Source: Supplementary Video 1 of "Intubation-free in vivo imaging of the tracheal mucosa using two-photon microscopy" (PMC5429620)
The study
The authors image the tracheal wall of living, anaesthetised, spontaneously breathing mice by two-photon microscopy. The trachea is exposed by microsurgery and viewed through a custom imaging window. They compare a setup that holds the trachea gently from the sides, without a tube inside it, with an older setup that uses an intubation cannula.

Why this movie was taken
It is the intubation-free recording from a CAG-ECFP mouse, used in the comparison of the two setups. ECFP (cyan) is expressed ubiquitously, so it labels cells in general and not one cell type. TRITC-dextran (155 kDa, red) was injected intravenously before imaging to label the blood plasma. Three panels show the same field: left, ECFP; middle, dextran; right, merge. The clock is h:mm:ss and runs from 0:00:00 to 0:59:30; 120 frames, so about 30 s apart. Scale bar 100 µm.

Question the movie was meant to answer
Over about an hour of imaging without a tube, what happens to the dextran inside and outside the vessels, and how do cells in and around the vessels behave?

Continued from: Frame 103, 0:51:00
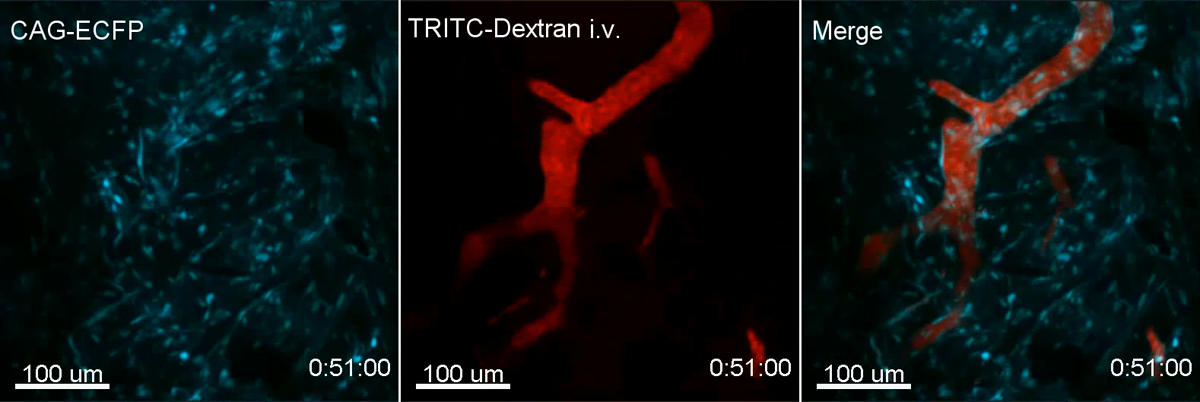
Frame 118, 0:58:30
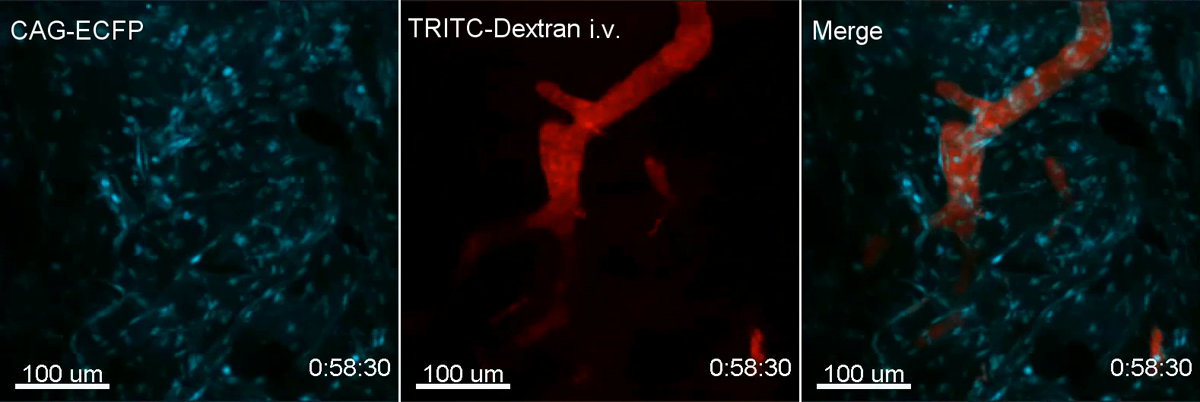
Compact ECFP-expressing cells now crawl over the main vessel, the clearest cell movement along it so far. One crosses the upper lumen from its lower toward its upper side between 51:00 and 58:00, moving about 20 µm, roughly 3 µm per minute. Another, near the left-branch junction, rounds, stretches and rounds again from 53:30 while advancing about 17 µm. A third appears beside the wall at 55:30, stays two minutes, then starts across the lumen. An elongated wall cell between them stays put, so these are not shifts of the whole tissue. In other venules, leukocytes adhere, crawl along the endothelium and then cross it (PMC3603207); crawling leukocytes fit best here, although one imaging plane cannot prove that they are inside the lumen. A bright, compact cell is at the lumen's upper edge at 57:30 and on the wall by 58:30.

The stromal haze reaches about 6–9% of the lumen's brightness. The lumen has dimmed further, to little over half its earlier peak, but still carries clear tracer inside sharp edges, so leakage remains slow and slight.

The lower branches fade proportionally faster than the main lumen, most clearly by 58:30, so tracer clearance alone cannot explain their loss; depth drift is likelier, with reduced local flow possible. The small vessel's lower segment, bright at 53:30, is broken by then.

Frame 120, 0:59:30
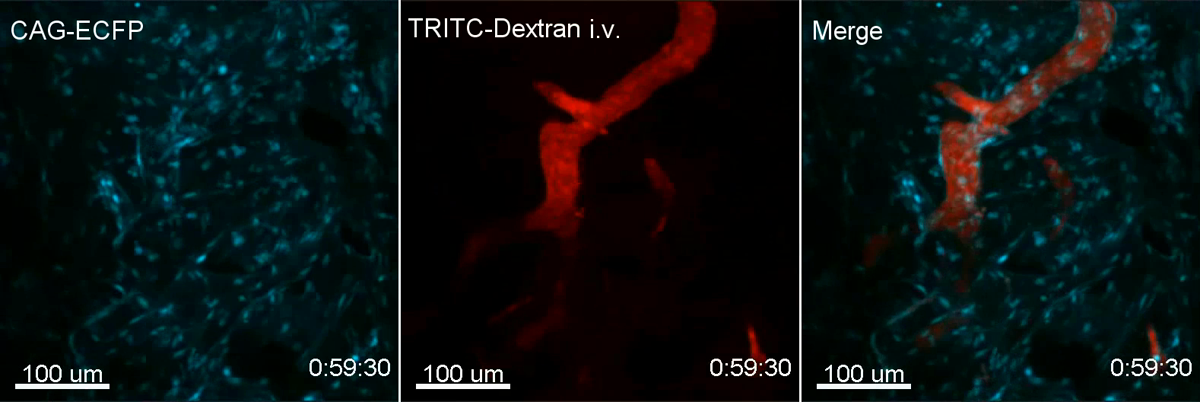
A compact cell crosses the main vessel in the last minute, so leukocyte-like traffic is active as the hour ends. The cell that had held beside the wall until 57:30 moves about 20 µm between 58:30 and 59:30, reaching the opposite side of the lumen, where it lies elongated. This is several times faster than the other crawling cells; a leukocyte creeping over the endothelium fits, though the plane cannot show on which side of the wall it is. The cell near the left-branch junction, which had been advancing, barely moves now. The bright, compact cell at the upper wall shifts about 4 µm, from the lumen's edge to just outside it, which could be the end of an exit or a small shift of the vessel.

Most 155 kDa dextran is still inside sharp vessel edges at 59:30, but the stroma near the vessels carries a faint haze, about 7–9% of the now dimmer lumen. For this field, lateral holding without a tube caused slight, slow seepage at most, with a vessel about a third wider than at the start; one recording cannot show whether intubation would be worse.

The upper side branch brightens by 59:30 as the lower fork dims, and the small vessel's lower segment brightens at 59:00, then thins again. Small tilts remain likelier than altered flow, so the capillary losses over the hour cannot be read as closure.

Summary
The tracheal mucosa is fed by small vessels whose endothelium keeps large plasma molecules inside while allowing leukocytes to adhere and exit when needed. Here the 155 kDa dextran filled a main vessel, probably a venule, and most of it stayed inside sharp edges from 0:00:00 to 0:59:30. From about 38 minutes a faint, diffuse haze built up between the vessels, reaching 7–9% of lumen brightness at the end. The vessel's upper part widened from about 22 to 30 µm, mainly between 17 and 34 minutes, and its lumen dimmed by nearly half from its peak near 15 minutes.

From about 5 to 17 minutes, lower branches and a connected capillary loop came into view. Parts of the loop faded from 22 minutes, and the lower branches by 58:30. Vessels and ECFP-expressing cells changed together, so drift in imaging depth explains this better than growth or closure, although local flow may also have varied.

Most ECFP-expressing cells held position. A stromal cell repeatedly reshaped and moved slowly early on, one compact cell may have left the vessel near 43 minutes, and several crawled over it in the last eight minutes.

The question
The movie answers the dextran part fairly clearly for this field: no detectable haze for the first half hour, then slow, slight seepage. The haze spares an ECFP-poor patch and does not follow ECFP brightness, so it is probably real tracer outside the vessels, though out-of-focus light may add to it. In the intubated recording of the same study, haze is obvious by 10 minutes and averages about two thirds of the remaining vessel signal by 59:30. Display settings may differ, and these are single recordings, but the contrast is large.

The cell part is answered partly. Movement is visible: about 3 µm per minute for two compact cells on the main vessel after 51:00, and about 20 µm in the final minute for another. They behave like crawling leukocytes. Ubiquitous ECFP, 30 s intervals and depth drift leave their identity, and whether any truly crossed the wall, unresolved.

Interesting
1. Compact ECFP-expressing cells crawl over the main vessel from 51:00 to 59:30, and one appears to pass from the lumen's edge to just outside between 42:00 and 43:30. This could be a mild, late leukocyte response, alongside the haze and widening. Confidence is moderate for crawling and low for exit. Ly6G or LysM-GFP labelling with fast z-stacks would test whether they are leukocytes crossing the wall.

2. A roughly 40–50 µm patch lacking both ECFP and dextran lies in the stroma to the side of the main vessel, clear at 12:00 and still present at 59:30. It could be a fat cell, a gland lumen or a lymphatic. Its presence is fairly certain, its identity is not; LYVE-1, lipid and epithelial markers would separate these.

3. A dark gap in the plasma signal creeps down the outer capillary limb from 21:00 to 24:00, at roughly 30 µm per minute. It is probably a cell or cluster squeezing through a slowly perfused capillary. Fast line scans with labelled red cells and leukocytes would identify it, and would show whether the later break-up of the inner limb at 42:00 was flow or depth.

